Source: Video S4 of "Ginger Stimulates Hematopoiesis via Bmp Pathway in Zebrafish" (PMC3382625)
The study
The authors expose zebrafish embryos to ginger extract or its purified compounds and examine blood formation. In one assay, embryos are first made anaemic with phenylhydrazine, a chemical that destroys red blood cells, then washed and given a test treatment.

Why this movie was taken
It is one example from the cell-counting assay. The live, anaesthetised Tg(gata1:dsRed) embryo had 0.5 µg/ml phenylhydrazine from 33 to 48 h after fertilisation, then 2 µg/ml ginger extract from 54 h, and was filmed at 5 days. Its comparison is an anaemic embryo without ginger (Video S3). dsRed, driven by the gata1 promoter, marks red blood cells and their precursors; it appears here as white on black. Single panel, fluorescence microscope, tail region beyond the proctodeum, aimed at the caudal artery (part of the dorsal aorta). The frames carry no labels, so which band is the artery is not marked. 100 frames at 40 frames/s, 2.5 s; the filmed field is given as 327 × 246 µm.

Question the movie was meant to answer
How many dsRed-labelled cells pass through the filmed stretch of artery in this embryo, and how fast do they move?

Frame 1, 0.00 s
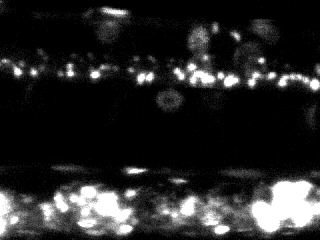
The embryo's tail circulation is a loop driven by the heart: the caudal artery carries red cells tailward beneath the notochord, and the caudal vein returns them. Between these vessels lies the caudal haematopoietic tissue, known from other work as a site where blood progenitors expand and mature at this age. Phenylhydrazine destroys red cells by oxidising their haemoglobin, so the dsRed cells traversing the artery provide a readout of how well the blood has been replenished. A count also depends on flow speed, because faster flow brings more cells past per second.

At 5 days, this embryo has abundant dsRed-positive cells in its ventral tail. Bright, crowded clusters probably occupy the haematopoietic tissue and vein, although one frame cannot separate resident precursors from slow venous blood. The broad dark band above is probably the notochord, placing the artery in the narrow channel just beneath it. Only a few separated, spindle-shaped signals lie there, roughly 20–40 µm long. That exceeds a red cell's length, so they may be cells smeared by rapid flow during exposure, or stationary elongated cells. The row of dots and the dim round cells above probably lie in or near the spinal cord, but a bright elongated signal at the dorsal margin may be blood in the dorsal longitudinal vessel. Neither flow nor ginger-driven recovery can be judged yet.

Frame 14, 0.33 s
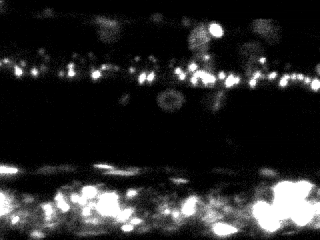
The heart is driving red cells around the full tail loop, and the film opens inside a beat. The leading arterial cell runs beneath the notochord at about 1.0–1.3 mm/s for the first 0.1 s, then brakes to under 400 µm/s by 0.25 s and rounds up, so its stretched shape was partly motion smear. A close pair enters behind it and drifts the same way at roughly 400–450 µm/s, while a cell along the ventral edge runs the opposite way at about 250 µm/s. This supports artery above and vein below. One small spindle just below the artery stays put and should not be counted as flow.

Cells also leave the artery: a faint one rises across the notochord at about 400–450 µm/s, probably in an intersegmental vessel. The bright dorsal cell travels tailward, slows from about 350 to under 200 µm/s and starts turning ventrally, probably from the dorsal longitudinal vessel into another segmental branch. The fixed clusters are consistent with resident haematopoietic cells, but flow alone cannot show that ginger restored them.

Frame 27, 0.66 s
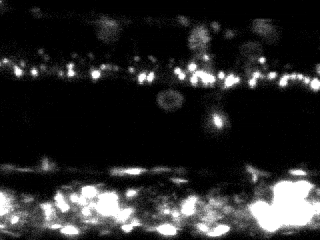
A heartbeat sends a strong pulse through the artery, beginning near 0.32 s. One bright arterial cell accelerates to about 1.5–1.7 mm/s and blurs into a streak up to 70 µm long, then it and the cells behind it slow to roughly 500–700 µm/s and shorten. Arterial speed therefore changes several-fold within a beat, and a speed for this embryo must average whole beats. Cells along the ventral vein carry the same pulse late and weakened: they speed up from about 280 to 550 µm/s, roughly 0.1 s behind the artery, as expected once small vessels have damped the pressure wave.

The bright dorsal cell completes its turn in a burst of about 450–600 µm/s soon after the arterial surge, then descends across the notochord at about 200–280 µm/s, so the segmental branch feels the beat too. A fainter cell ahead of it takes the same path, reaches the arterial level and continues ventrally, so this vessel is probably an intersegmental vein draining to the caudal vein. Such returning cells overlap the artery in view and should not be counted as arterial. The packed ventral clusters stay fixed, consistent with resident or trapped cells.

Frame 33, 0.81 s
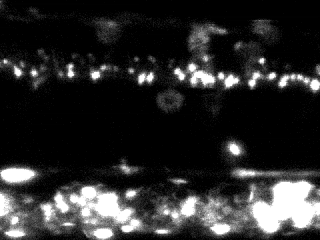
The heart delivers another pulse to the artery. The bright arterial cell first drifts at about 350–500 µm/s, then from roughly 0.73 s surges to 1.1–1.4 mm/s and smears into a streak. Just upstream, a very bright signal arrives at about 900 µm/s. It is broader than the other arterial cells, and motion smear lengthens a cell only along the flow, so it may be a clump or overlapping cells, which makes it uncertain to count as one.

A faint cell leaves the artery and climbs across the notochord at roughly 550–750 µm/s, bending midway as intersegmental vessels follow the chevron-shaped somite boundaries; this one is probably an intersegmental artery. By contrast, the bright descending cell stays near 200–250 µm/s during the first 0.1 s of the surge, and venous return stays near 400 µm/s, as expected if the pulse reaches these vessels late as well as damped. The cell ahead of it continues ventrally, narrow and elongated as if squeezed, strengthening the case for an intersegmental vein. The resident clusters do not move.

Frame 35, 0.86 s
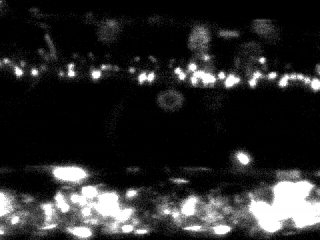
The heart's pulse now spreads into the side branches. The very bright arterial signal crosses the tail at about 0.9–1.0 mm/s, while the cell farther downstream has eased to around 0.9 mm/s. A faint cell leaves the artery, bends dorsally and crosses much of the notochord at over 1 mm/s. Its branch lies about one segment tailward of the previous climber's, and its speed is much higher than that of the bright descending cell, which stays near 260 µm/s, so this is probably a second intersegmental artery. Such cells count in the upstream artery but not beyond the branch, so the total depends on where the counting line lies. In the more headward branch, the earlier climber passes the spinal cord, while venous cells return at about 410–470 µm/s.

At this speed, motion smear could add about 25 µm, explaining most of the very bright signal's 35 µm length. Its width may come from saturated, spreading light, so a single cell is as plausible as the clump I suggested earlier.

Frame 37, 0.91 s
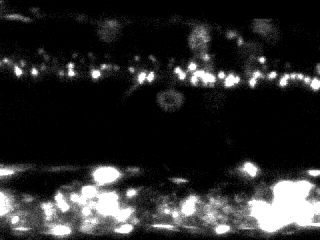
The arterial pulse is now dying away. The very bright arterial cell slows from about 850 to 650 µm/s and shortens from roughly 35 to 27 µm, while its signal broadens slightly. Less smear packs more light into each spot, so the change fits one very bright, saturated cell, though it does not exclude a clump. Another cell enters the artery behind it, while one leaves downstream.

The segmental vessels show both halves of their loop. A faint climbing cell passes the spinal cord and turns headward at about 0.9 mm/s, probably into the dorsal longitudinal vessel. Farther tailward, another dorsal cell bends ventrally at under 200 µm/s, apparently joining the route of the bright descending cell. That cell, with a very faint one behind it, has now reached arterial level at about 280 µm/s and could be miscounted there. Venous cells return at roughly 400–600 µm/s, but one bright cell among them stays put, probably resident or lodged.

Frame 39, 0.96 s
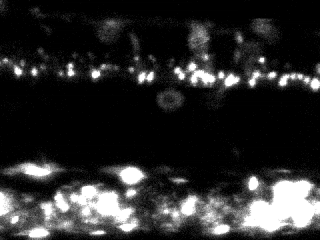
The heartbeat's push on the artery is fading. The very bright arterial cell slows to about 500 µm/s and rounds up to roughly 25 µm, again favouring one saturated cell over a clump. The signal entering behind it slows from nearly 900 to about 600 µm/s; its faint, uneven shoulders suggest a dimmer cell overlapping or in a different plane, so this passage could count as one or two.

The bright descending cell passes ventrally through arterial level at about 300 µm/s without being swept along the artery, and narrows as it nears the haematopoietic tissue. This strengthens its route as an intersegmental vein leading to the caudal vein. The dorsal cell following it is now clearly two cells, the leader speeding to almost 300 µm/s. The faint climber in the second, more tailward artery reappears beside the spinal cord, still near 1 mm/s.

Most venous cells return at 400–600 µm/s, but one thin streak probably reaches 700–800 µm/s, so venous speeds vary more than I described.

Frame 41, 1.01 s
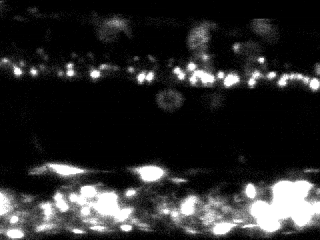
The artery is now in the slow phase between heartbeats, but its cells do not share one speed. The very bright cell, along the ventral side of the channel, drifts at about 400 µm/s, while the signal behind it gains on it at 550–620 µm/s and a thin streak downstream keeps about 600 µm/s. Probably flow is slower near the vessel wall, as in other small vessels. At 400 µm/s smear can add only about 10 µm, yet the bright signal stays nearly 30 µm long and does not shorten further, so my preference for one saturated cell over a clump was too strong.

The dim material around the trailing signal partly separates: a faint streak peels off into the more headward segmental artery, supporting an overlapping second cell. In the more tailward one, the climbing cell slows to about 500 µm/s as it curves headward beside the spinal cord. The descending cell slows to about 170 µm/s as it approaches the haematopoietic tissue, probably nearing its entry to the vein. Venous cells return at 400–480 µm/s past stationary clusters.

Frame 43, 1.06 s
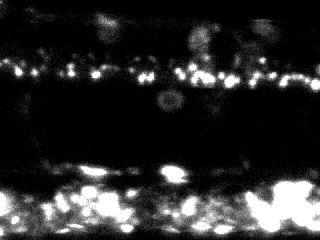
The artery stays in its slow phase, and its cells remain out of step. The very bright cell moves at about 450–500 µm/s while the signal behind it eases from roughly 630 to 590 µm/s, still gaining and shortening. As the bright cell advances, it uncovers a faint, nearly stationary signal in its wake, close to the mouth of the more tailward segmental artery, and overlaps the fixed spindle ahead. Overlap therefore probably inflated its 30 µm length last time; now nearer 25 µm, it again fits one saturated cell, though a clump remains possible.

Two faint cells climb the more headward segmental artery in succession at about 700 µm/s, confirming that some upstream cells never reach the downstream artery. The earlier climber in the other artery slows to about 200 µm/s near the dorsal vessel, while two returning cells descend at about 180–250 µm/s. The bright descending cell touches the ventral cluster, probably entering venous or haematopoietic-tissue channels; overlap hides the junction. Ventral venous cells return at about 290–500 µm/s past unmoving clusters.

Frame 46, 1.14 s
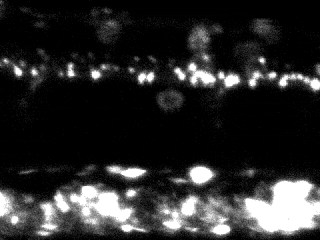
The artery remains between pulses, and its slow flow draws neighbouring cells apart. The signal trailing the very bright cell lengthens from about 27 to 40 µm without a sustained rise in speed, then shows a bright leader at roughly 550 µm/s and a dimmer follower behind. Motion smear cannot explain that, so this passage probably counts as two cells. The very bright cell, at about 350–380 µm/s, clears the spindle, which reappears in place, confirming a resident or lodged cell. The bright one, still about 24 µm long, may be one saturated cell or a clump. The faint signal in its wake leaves the branch mouth and drifts on down the artery at about 400 µm/s, so it paused there rather than being lodged.

Flow in the more headward segmental artery also eases: the two climbers drop to roughly 300–550 µm/s. The bright descending cell sinks further into the ventral cluster at about 100 µm/s, while a fainter one crosses arterial level and briefly overlaps a passing arterial streak, a real miscounting risk. A clearly tracked venous cell returns at about 390 µm/s.

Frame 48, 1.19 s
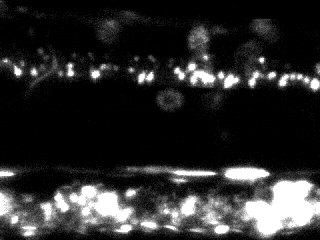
The heart's next beat reaches the artery, about 0.42 s after the surge near 0.73 s began, which itself followed the one near 0.32 s by about 0.4 s. These two intervals imply roughly 145–150 beats per minute and set the minimum time over which speed should be averaged. The very bright cell accelerates from about 360 to 730, then 1,150 µm/s, stretching from 25 to 46 µm. Subtracting the expected motion smear leaves about 16 µm each time, so it travels as one compact object: a saturated cell or a tight clump.

The pulse also pulls the trailing pair apart. Its leader averages about 1.2 mm/s while the dimmer follower makes roughly 700–800 µm/s, which strengthens the two-cell count. Another bright cell enters upstream, and the lodged spindle stays put as the leader passes it.

In the more headward segmental artery, climbing signal is drawn into a long streak tracing the bend, consistent with the pulse spreading there. Descending cells still move at only 200–250 µm/s and venous cells return at about 420–490 µm/s, as expected so early if the beat arrives there late and damped.

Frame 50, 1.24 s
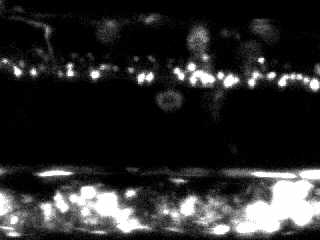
The heart's pulse now drives the artery at full speed, about as fast as in the surge near 0.4 s. The very bright cell moves at about 1.5–1.6 mm/s and begins leaving the field downstream. Its leading neighbour reaches roughly 1.5–1.7 mm/s, so beats can peak above the 1.1–1.4 mm/s of the surge near 0.75 s. That neighbour closes the gap until the two streaks briefly merge, then shows a narrow notch between them: smear at peak flow could make two cells count as one. The newest upstream cell holds near 1.2 mm/s, perhaps because it travels nearer the wall. At least two dim signals now trail the fast neighbour, so the single "dimmer follower" was probably more than one cell.

In the more headward segmental artery, the climbing signal passes the spinal cord and turns headward at about 1.4–1.7 mm/s. Its 80 µm trail exceeds one cell's smear, suggesting successive cells. A faint descending cell stays near 330 µm/s and venous cells near 400–550 µm/s, so the returning side still shows little of this surge.

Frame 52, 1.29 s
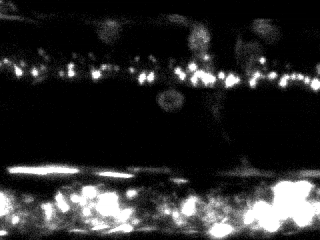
The heart's pulse still drives the artery hard, and its effect now reaches the dorsal loop. The very bright cell and its fast neighbour leave downstream, the latter at about 1.6 mm/s, while the following arterial cell eases only from roughly 1.3 to 1.2 mm/s. Another bright signal enters behind it. Its 73 µm length exceeds the 45 µm or so expected for one smeared cell, so it is probably at least two cells in tandem.

A cell in the dorsal vessel speeds up from about 440 to 650 µm/s. Faint signal in the intersegmental vein lengthens, its leading end near 500 µm/s, so the beat arrives on the returning side about 0.1 s after the artery. Another returning cell reaches arterial level and overlaps a dim arterial passage, risking a miscount.

A bright portion of the large ventral cluster moves headward and overlaps the bright cell that stays fixed beside it, so that cluster includes circulating venous blood as well as resident or lodged cells.

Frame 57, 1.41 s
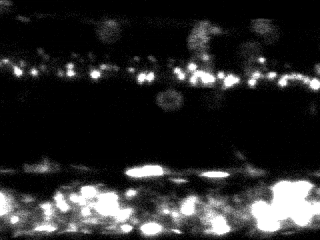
The artery's pulse is fading, and cells that fast flow had spread out now bunch up. The long bright arterial signal slows from about 1.2 mm/s to 600 µm/s and shortens from roughly 73 to 40 µm. After subtracting expected smear, it still shrinks from about 40 to 25 µm or so, with a slight step along its length. This fits two offset cells overlapping as the rear one catches up, so counting only in slow flow could also merge cells. The cell ahead slows from about 950 to 600 µm/s as it passes the fixed spindle.

Cells in the intersegmental vein ease to roughly 260–310 µm/s, one merging visually with dim arterial signal. Another cell climbs past the spinal cord and turns headward at about 500–800 µm/s.

In the vein, one bright cell returns at about 560 µm/s. A second bright portion comes out of the large cluster at only about 240 µm/s, by a slightly more dorsal route, and begins to overlap the bright cell fixed beside the cluster. This supports circulating blood within the cluster and suggests that some of its channels are slower than the main vein.

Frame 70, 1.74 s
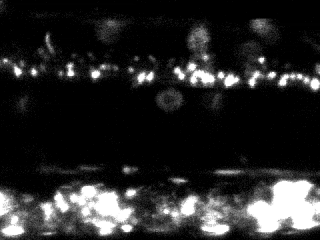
The heart delivers its next pulse, the fourth to start during the film, beginning near 1.57 s, about 0.42 s after the last and close to 143 beats per minute. Before it, the long bright arterial signal drifts at about 400–570 µm/s and briefly resolves into two lobes, strongly supporting two cells. The pulse then carries the pair out downstream at roughly 1.2–1.4 mm/s, behind the cell ahead. Mostly dim cells occupy the artery afterwards, so the count depends on the sampling time and brightness threshold.

The vein shows the pulse too. One bright cell slows from about 500 to 360 µm/s, then reaches roughly 530 µm/s; another, which had overlapped the fixed bright cell beside the large cluster, emerges from it at about 260 µm/s and speeds up to about 400. Venous speed thus changes about twofold per beat, far less than in the artery and roughly 0.1 s later.

Faint cells climb the more headward segmental artery, while others turn into the vein branch at about 200 µm/s. A narrow signal appears between artery and ventral cluster, consistent with that branch draining into the vein.

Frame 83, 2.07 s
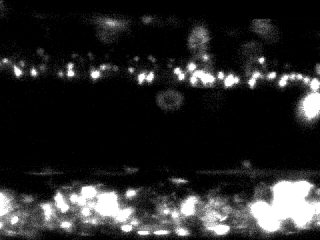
The artery finishes one beat and receives the next, starting near 1.97 s. The last bright cell slows from about 930 to 690 µm/s and leaves; the next, dimmer arrival falls from roughly 650 to 370 µm/s, before faint signals stretch again. The 0.4 s interval keeps the heart near 145 beats per minute.

The branches divert a large share of this dim stretch. At the mouth of the more tailward segmental artery, dim signal twice bends into an L and splits: part climbs the notochord at about 500–600 µm/s and part stays in the artery, so at least two cells leave there. In the more headward one, two brighter cells pass the spinal cord and turn headward into the dorsal vessel. In the vein, three bright cells emerge in single file at about 300–390 µm/s from beneath the large cluster, passing the bright cell fixed beside it, so venous blood runs through or under that cluster.

A huge saturated signal now appears beside the dorsal notochord and shifts ventrally at about 400–450 µm/s, too fast for crawling. It lies about one segment beyond the vein branch, so it is probably a very bright cell or clump in the next intersegmental vessel. Its halo exaggerates its size, and it should not count as arterial.

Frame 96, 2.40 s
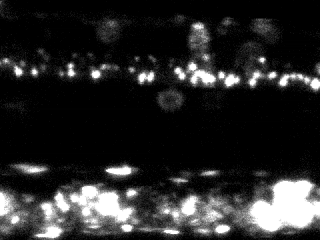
The beat that began near 1.97 s fades, and bright red cells return to the artery after the dim stretch. A dim streak covers about 1.1–1.3 mm/s, then slows to roughly 700 µm/s by 2.22 s. A bright cell then enters and eases from about 640 to 400 µm/s, and a second follows by 2.35 s. Cells therefore arrive irregularly, so the dim stretch was probably chance spacing, and a 2.5 s count is sensitive to its window.

A dim returning cell crosses arterial level and slips into the tissue beside the large cluster, at about 320 then 210 µm/s, strongly supporting this branch as an intersegmental vein. The huge signal speeds up to about 650 µm/s ventrally and leaves the field, so it was clearly circulating, probably down the next intersegmental vein. A dorsal cell travels tailward at 200–300 µm/s and begins turning ventrally, while venous flow slows to roughly 220–400 µm/s.

The clusters and spindle stay fixed. Without the untreated comparison, this flow cannot show that ginger restored it.

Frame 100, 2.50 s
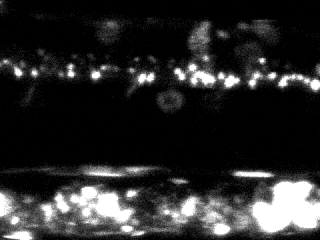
The heart starts the sixth beat to begin in this film, and the artery and its dorsal branches respond almost together. The leading bright arterial cell accelerates from about 0.9 to 1.4–1.6 mm/s; cells behind it reach similar speeds, smearing into overlapping streaks that defeat a certain count. Surge onsets from about 0.32 to 2.40 s span five intervals averaging 0.415 s, or about 145 beats per minute.

Two faint signals leave the artery about 80 µm apart and climb the notochord at roughly 0.9–1.5 mm/s, so both intersegmental arteries divert cells in the same beat. At one mouth, an L-shaped signal separates into a bright cell continuing tailward and a dim one climbing, as in the earlier splits there.

Venous cells still return at about 300–340 µm/s, consistent with a delayed, damped pulse. Arterial speed thus cycles between roughly 0.3 and 1.7 mm/s; recovery still requires comparison with the untreated embryo.

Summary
The heart drives dsRed-positive blood cells tailward through the caudal artery beneath the notochord, and the caudal vein returns them along the ventral edge. Arterial flow surges with each heartbeat. The film opens within one surge, and later surges begin near 0.32, 0.72, 1.14, 1.57, 1.97 and 2.40 s, putting the heart at about 145 beats per minute. Between surges cells slow to roughly 300–600 µm/s and shorten (1.14 s); at surge peaks they reach about 1.5–1.7 mm/s and smear into streaks (0.40, 1.24, 2.50 s).

Some cells never reach the downstream artery. They climb two probable intersegmental arteries about 80 µm apart (0.81–0.91, 1.77–1.92, 2.50 s), while others descend a probable intersegmental vein into the ventral tissue (0.86–1.14 s). Venous flow is mostly 280–570 µm/s: it pulses about twofold against four- to fivefold in the artery, roughly 0.1 s later, as expected after small vessels damp the pressure wave.

The large ventral clusters stay mostly fixed, consistent with haematopoietic-tissue cells or lodged blood, but circulating venous cells emerge from beneath one of them (1.29, 1.41, 2.07 s). Artery, vein and tissue are identified by position and flow direction, since no vessel marker is shown.

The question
The movie answers this partly. Roughly ten bright signals (9–13, depending on threshold) cross any one line of the artery in 2.5 s, several probably being two or more cells, plus dim ones; an exact count is not secure. Cells merge in slow flow (1.41 s) and fast flow (2.50 s), returning cells cross the arterial level, and side branches make the count depend on where the counting line lies.

Speed is clearer: about 0.3 to 1.7 mm/s within each beat, averaging about 0.8 mm/s over five beats. The very bright cell crosses the field from about 0.8 to 1.25 s, roughly one beat, averaging about 0.7 mm/s (0.86, 1.14 s).

In the anaemic embryo without ginger (Video S3), only about five cells cross, at similar speeds (about 0.3 to 1.6 mm/s), while roughly twenty or more signals cross in an untreated 6-day embryo (Video S2). The S3 difference is therefore in cell number rather than flow, which fits other work in which embryos with reduced haematocrit kept their caudal artery flow [PMC10721208]. That agrees with recovery under ginger, but one embryo per condition, with unknown display scaling that may hide dim cells, cannot establish it.

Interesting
1. Circulating cells differ greatly in dsRed brightness (0.86, 1.14 s). New cells and survivors of phenylhydrazine might carry different reporter levels, but focus, clumping and saturation also matter. That brightness varies is certain; an age difference is a guess. Sorting bright and dim cells, then staging them by morphology and haemoglobin, would test it.

2. Bright cells emerge from beneath the large ventral cluster into the vein, including three in single file (2.07 s), passing one cell that never moves. This could be venous blood running under the cluster or newly released cells. The emergence is fairly certain, its source unknown. Photoconverting the cluster in embryos with labelled endothelium, with longer filming, would separate them.

3. Bright spots along the dorsal notochord, and a dim ring-shaped signal just below them, never move (0.00–2.50 s). They could be autofluorescent pigment cells, reporter expression outside blood, or lodged cell remnants. Their immobility is certain, their identity open. A dimmer row at the same level in the embryo without ginger (Video S3) argues that ginger is not needed for the dots. Imaging non-transgenic siblings, then neural and pigment-cell markers, would distinguish these; untreated transgenic siblings would show whether phenylhydrazine matters.

